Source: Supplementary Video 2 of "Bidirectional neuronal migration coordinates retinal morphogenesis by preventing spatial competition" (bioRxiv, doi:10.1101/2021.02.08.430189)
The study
The authors film photoreceptors, the light-sensing neurons, as they emerge in the retina of living zebrafish embryos while the tissue is still growing, and compare them with human fetal retina and human retinal organoids. They ask how emerging neurons and dividing progenitor cells share the same space.

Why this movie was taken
It is part of the basic description in unperturbed embryos and shows a whole retina. After a title card there is a single panel. Tg(ath5:gap-RFP), in gray, labels early neurogenic progenitors and cells arising from them. Tg(crx:gap-CFP) labels differentiating photoreceptors, coloured by signal intensity from dark purple (min) through orange to pale yellow (max). Live light-sheet imaging; the methods give one stack every 5 min for about 16 h at 28.5 °C. The crx signal was denoised with a deep-learning method (CARE). The printed clock is hours:minutes; embryo age at the start is not stated for this movie. Scale bar 50 µm.

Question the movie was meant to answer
Where in the retina are crx-positive cells found, and do their positions, shape and signal change over time?

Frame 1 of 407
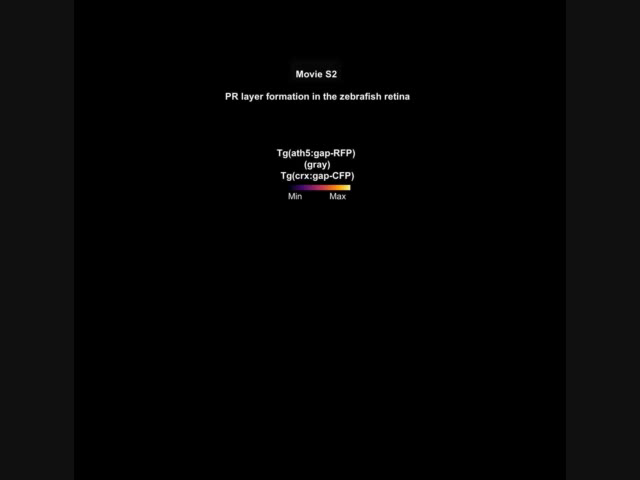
The zebrafish retina begins as a pseudostratified neuroepithelium, a single layer of elongated progenitors that span from the apical surface, against the pigment epithelium, to the basal surface, toward the lens. Their nuclei sit at many depths but move to the apical surface to divide, so that surface must be kept accessible while the tissue grows. Photoreceptors also belong there: their mature layer lies at the apical side, where outer segments meet the pigment epithelium. Newborn photoreceptors and mitotic progenitors therefore potentially compete for the same space.

Two membrane-targeted reporters follow this. The ath5 reporter marks neurogenic progenitors and, because the fluorescent protein persists, their descendants, which from other work include ganglion cells and photoreceptors as well as other neurons. The crx reporter marks cells differentiating as photoreceptors; its intensity should rise as protein accumulates, so it reports maturation only approximately and with a delay. The movie can test whether crx-positive cells stay apical from the start or spend time deeper, and whether they change shape as the layer forms.

No retina is visible yet, only the title card, so this frame says nothing about the tissue's starting state. The dark field should not be read as absence of crx expression.

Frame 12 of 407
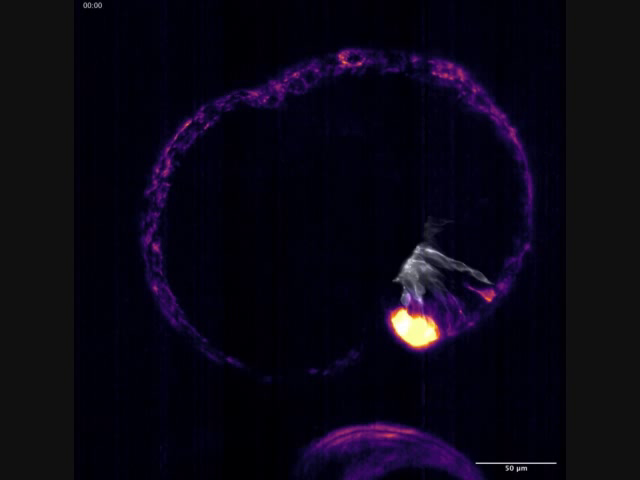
Neurogenesis has begun locally rather than across the whole retina. Ath5-labelled cells form one small fan, converging basally toward the lens and spreading apically. In zebrafish the first retinal neurons arise in a ventronasal patch near the optic stalk, and this cluster is probably that patch; the rest of the neuroepithelium carries almost no ath5 label. At the fan's edge two slender ath5 cell bodies lie one behind the other on a thin strand that reaches almost to the apical surface, the shape of epithelial progenitors or newborn neurons that have not let go.

Crx signal is already present at the apical side of the patch. A separate flask-shaped cell has its body near the apical surface and a thin basal process, consistent with an early photoreceptor. The saturated mass beside the fan cannot be resolved into cells; its place at the apical side of the patch suggests precocious photoreceptors, but expression outside the retina is not excluded. The weak rim around the eye probably comes from pigment epithelium or surrounding tissue, so it should not be counted as a photoreceptor layer.

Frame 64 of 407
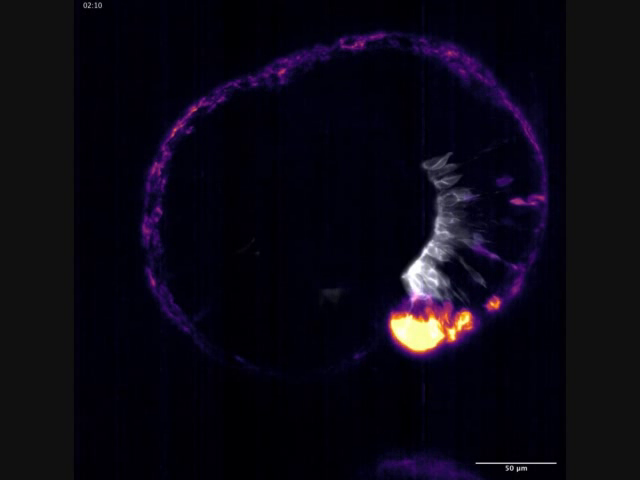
Neurogenesis is spreading out of the initial patch through neighbouring neuroepithelium. The ath5-labelled fan has become a curved basal row facing the lens; its cells are probably mostly newborn ganglion cells. The lengthening probably reflects newly expressing cells along the curve more than migration from the patch. The two tandem ath5 bodies part, and the outer one stays near the apical side on its thin strand, with no clear crx signal by 02:10.

Photoreceptor differentiation follows the same direction. Beside the saturated mass, faint apical cells brighten steadily, as expected from accumulating crx reporter. They now merge with the mass, which makes it more likely to be a densely packed early photoreceptor patch.

Farther along, crx first appears weakly in cell bodies lying well below the apical surface. One keeps a thin process to that surface, and over about an hour its body brightens and moves roughly 10 µm toward the surface. Young photoreceptors can therefore occupy deeper positions, probably while still apically attached. Whether this cell was born apically and moved basally first is not shown. The earlier flask-shaped cell has become compact apically for too long to be a single mitosis.

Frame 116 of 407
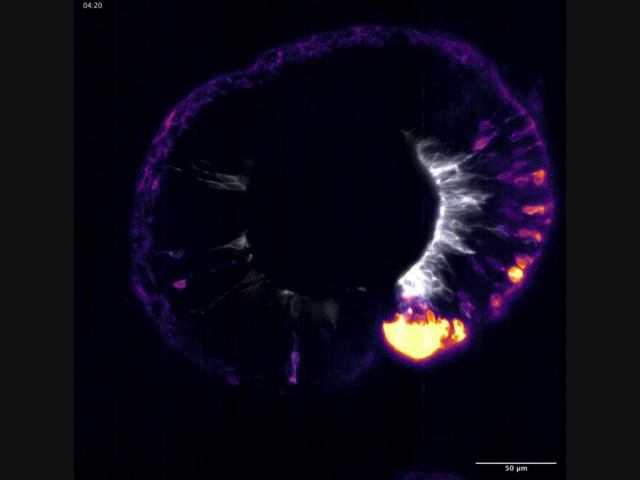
Photoreceptor differentiation now extends along most of the neurogenic side, and the cells sort by depth: faint crx cells lie deeper, between the ath5-rich basal row and the surface, while the brightest sit apically. One deep spindle-shaped cell brightens as its body moves apically over roughly an hour and a half, and appears to join the compact apical cells. This supports young photoreceptors returning from depth as reporter accumulates, probably guided by a retained apical process. Their earlier basal leg would precede detectable crx, so it remains unseen. Staying deep could leave apical space for dividing progenitors, but no mitoses are labelled here.

The outer ath5 cell that kept its strand appears to gain crx signal between about 02:20 and 03:00, a likely direct step from ath5 to crx, although a crx-positive neighbour could overlap it. The isolated apical cell beside the mass dims by 02:40, so reporter signal does not rise in every cell.

The ath5 row brightens and thickens. Across the eye, slender ath5 cells, glimpsed faintly just after 02:00, persist from about 02:55. The first deep crx cell appears there almost at once and more follow, so a second sector has begun neurogenesis, probably partly outside this plane.

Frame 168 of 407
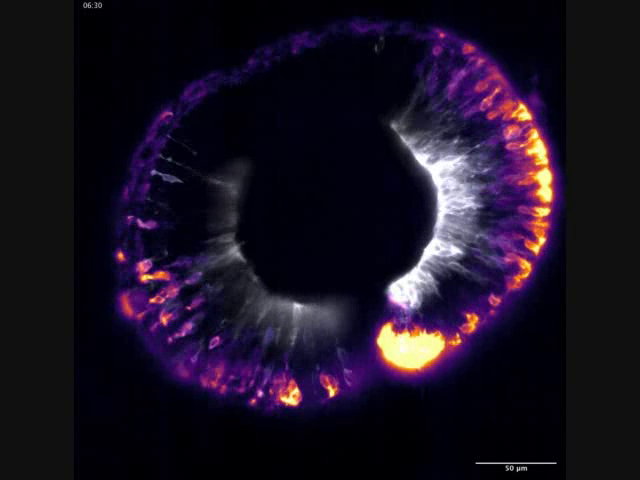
The photoreceptor layer on the first neurogenic side is filling in. At 04:20 separate bright crx cells stood at the apical surface. From about 05:25 the gaps between them close, and by 06:30 they form an almost continuous apical row. Faint crx cells persist beneath it, so newer cells probably keep feeding the layer from depth, although this crx reporter also labels bipolar cells [PMC5358108], which would stay deep. Faint, elongated cells extend the differentiating region past its former edge.

The second sector repeats the sequence, with a delay. Its ath5 cells join into a basal band, then slender crx cells multiply at many depths and brighten by 06:30, many before reaching the surface. This staggering argues that deep positions are a common stage of differentiation here, not a peculiarity of a few cells. The uppermost stretch of retina between the sectors still lacks crx cells.

Near the early mass, deep crx cells become fewer, but small clusters brighten at the apical surface between the mass and the first side's row, so recruitment there continues, only more sparsely.

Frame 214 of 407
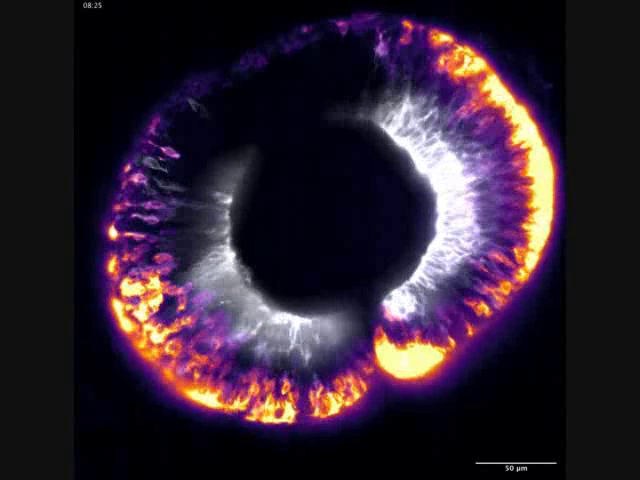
Photoreceptor differentiation is consolidating on the first neurogenic side and expanding rapidly in the second sector. The first side's apical row becomes a nearly unbroken, saturated crx band, so individual shapes there are lost. Fainter crx cells remain beneath it, either late photoreceptors or future bipolar cells. Beside the early mass the row stays patchy: bright cells next to the mass fade or leave the plane by 07:45, and others fill in farther along by 08:25.

In the second sector, more crx cells appear at several depths and brighten. Along part of it they build an apical row by 07:25. Farther along, a group of elongated cells becomes intensely bright yet stays below the surface for nearly two hours. Reporter accumulation and apical return are therefore only loosely coupled: these cells may be waiting for room or a later cue, although an oblique optical section could exaggerate their depth.

At both advancing edges, slender ath5 cells and faint crx spindles extend toward the still-unoccupied uppermost retina. Ahead of the first side's edge, a lone ath5 cell close to the apical surface elongates, gains crx from about 07:40 and is clearly positive by 08:25. This shows the ath5-to-crx step in one cell, and here it does not happen deep in the tissue.

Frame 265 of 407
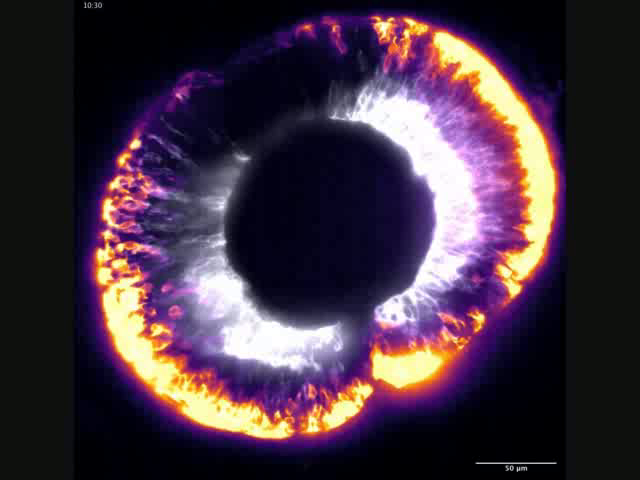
The second sector's photoreceptors complete much of their apical return. The intensely bright group that had stayed deep merges with cells at the surface by about 09:25, and by 10:30 the gaps have closed into a nearly continuous crx band. The deeper crx population thins as the band fills, as expected if cells are relocating rather than just brightening in place. Their delay was therefore temporary, although individual paths are lost in saturation. A few rounded, weaker crx cells remain deep, either late photoreceptors or future bipolar cells.

Basally, ath5 cells thicken into a bright band with a sharp outer edge, probably the forming ganglion cell layer, leaving a crx-poor zone between the layers.

At the advancing edge, neurogenic progenitors divide at the apical side. Two ath5 cells are round by 08:35; the leading one splits into two daughters lying side by side along the surface at 08:50, and the other, between young crx cells, becomes two-lobed at about 09:05 and probably divides too. Behind them, crx cells multiply and brighten, many still below the surface. From the first side, crx cells reach farther into the uppermost retina, narrowing the unoccupied gap.

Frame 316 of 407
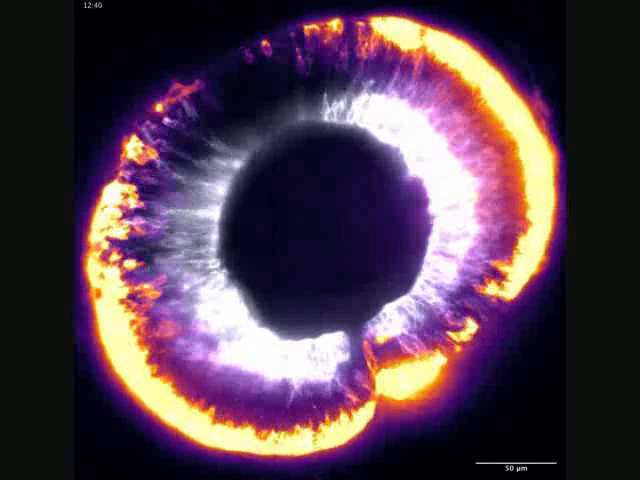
The second sector's photoreceptors finish assembling their layer. Near the fissure, slender crx cells still below the surface at 10:30 are absorbed into the apical band, whose ragged inner border becomes nearly smooth by 12:40. Toward the advancing edge, separate crx cells at several depths cluster apically and the gaps close, though a younger fringe remains deeper. Apical return therefore follows differentiation as a delayed wave.

Ahead of it, two ath5 cells round up near the apical surface by 11:55. One divides at 12:00, its two daughters lying side by side; the other loses its round outline over the next 15 minutes and may also divide. Progenitor mitoses thus continue where photoreceptors have not yet filled the surface. Crx cells narrow the uppermost gap from both sides, while a short stretch beside the early mass stays incomplete.

Beneath the mature bands, the formerly crx-poor zone now carries weak, diffuse crx signal, especially on the first side. Future bipolar cells may be starting to express crx, although light from the saturated photoreceptors contributes, since a fainter glow also rises in the adjacent lens, which holds no crx cells.

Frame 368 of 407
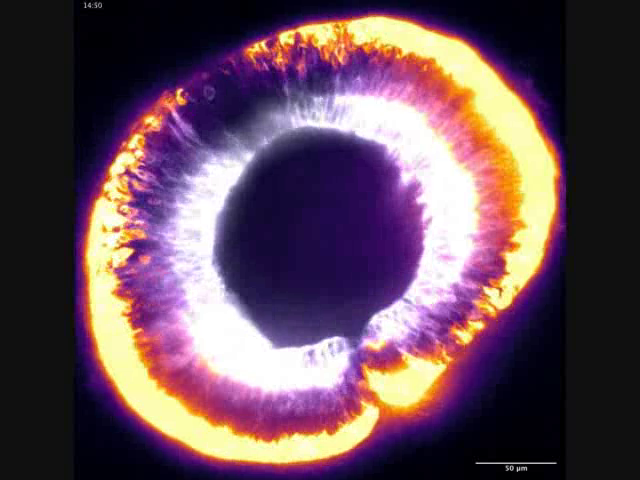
Photoreceptor differentiation is now filling in behind its two fronts more than advancing. In the second sector, separate crx clusters gain bright neighbours and join into an almost continuous apical row by 14:50, while elongated cells still lie beneath it. On the first side, faint spindles bordering the uppermost gap brighten and gather apically. The gap itself narrows little; an isolated crx cell at its surface condenses into a small bright body with specks around it by about 14:05, then fades almost completely. It may have died, or partly left the plane.

Beside the early mass, scattered crx cells form a ragged bridge, so that long-delayed stretch is closing too.

The sector's slender ath5 cells become a dense basal band, probably as new ganglion cells accumulate. A round ath5 cell just inside bright crx cells becomes two-lobed at 13:50, consistent with a division on the apical side where photoreceptors have already gathered. Another rounds up inside the gap by 14:50.

Crx signal beneath the mature bands strengthens in radial streaks, which suggests real expression, probably in future bipolar cells. Glow also rises in the crx-free lens over the same time, so part of the increase is stray light.

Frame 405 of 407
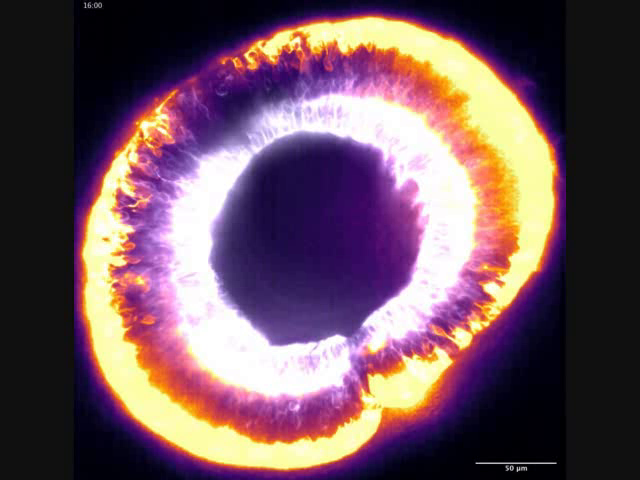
Photoreceptor differentiation reaches farther into the uppermost retina, but the two fronts have not met by 16:00, the last recorded time. At the second sector's edge, slender ath5 cells seen at 14:50 lie where crx-positive spindles appear by 15:05. From 15:35 this group brightens into a dense fan spanning the surface and deeper levels, consistent with neurogenic progenitors or their daughters entering photoreceptor differentiation. Just ahead, the ath5 cell that had rounded up stays round until about 15:05 and gives way to two small bodies by 15:30, probably its daughters. From the opposite side, flask-shaped crx cells extend the apical row, while another rounded ath5 cell lies near the surface ahead of them, possibly in mitosis.

Basally, the ath5 band reaches under the gap as separate columnar cells, so probable ganglion cell formation still runs ahead of the photoreceptor layer. Deep crx signal rises only slightly more, and glow in the crx-free lens beside the first side rises at least as much, so this last increase adds no support for bipolar expression.

Overall, young photoreceptors occupy deeper positions, then brighten and gather apically in a delayed wave. That could free surface for dividing progenitors, but this movie does not test that benefit or show the cells' initial basal movement.

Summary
Photoreceptors differentiate in a wave around the growing retina, and young cells settle at the apical surface, most of them after a stay deeper in the epithelium. Early on, ath5 marked one small fan, probably the ventronasal patch, with a dense crx-positive mass beside it. By 02:10 ath5 cells formed a curved basal row on the first side, and faint crx cells lay below the surface, some with apical processes. Crx cells there brightened and gathered apically, and the row was almost continuous by 06:30. The second sector was established from about 02:55. Many of its crx cells brightened while deep, and most joined an apical band between 09:25 and 12:40. Meanwhile a basal ath5 band thickened, probably the ganglion cell layer, and rounded ath5 cells divided at the apical side of the advancing edge, most clearly at 08:50 and 12:00. By 16:00 apical photoreceptors lined most of the retina, but the two fronts had not met. Deep, weaker crx signal appeared late beneath mature bands. A retained apical attachment probably guides the return; the movie does not show the mechanism.

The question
Crx-positive cells appear first beside the initial neurogenic patch, then around the retina, at both apical and deeper positions. Their positions change: spread over several depths at 02:10 (frame 64) and in the second sector at 08:25 (frame 214), they are mostly in an apical band by 12:40 (frame 316) and 16:00 (frame 405). Signal rises, though not in every cell. Shapes go from slender spindles to compact, crowded apical cells. The movie answers clearly for the population and only partly for single cells, because few could be followed and saturation hides shapes. The initial basal movement is not seen; in the study's single-cell movie (Video S1) it precedes visible crx, which appears at depth before the apical return. Some deep cells may be future bipolar cells, which this reporter also labels [PMC5358108].

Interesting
The stretch beside the early mass lagged. It was still incomplete at 12:40, although older and younger regions flanked it. The mass may be a separately specified precocious patch rather than the wave's source. Bright cells next to the mass faded by 07:45, so movement of tissue out of the plane near the fissure could contribute. I am moderately sure of the lag, less of its meaning. Lineage tracing, or photoablating the mass, would test whether its neighbours depend on it.

Brightness and apical return were loosely coupled. In the second sector, intensely bright cells stayed deep for nearly two hours, then joined the surface by about 09:25. Conversely, one ath5 cell in the uppermost retina gained crx from about 07:40 while close to the surface. Deep cells may wait for space or a cue. I am fairly sure of the delay, although oblique sectioning could exaggerate depth. Tracking sparsely labelled cells in 3D, with and without blocked progenitor divisions, would test this.

Deep crx signal strengthened in radial streaks after the photoreceptor band formed. Future bipolar cells may be starting crx expression, but glow rose in the crx-free lens too, so part of the increase is stray light. I am only moderately sure that any of it is real expression, and not that it is bipolar. Co-labelling with vsx1, and crx in situ hybridisation, would test this.

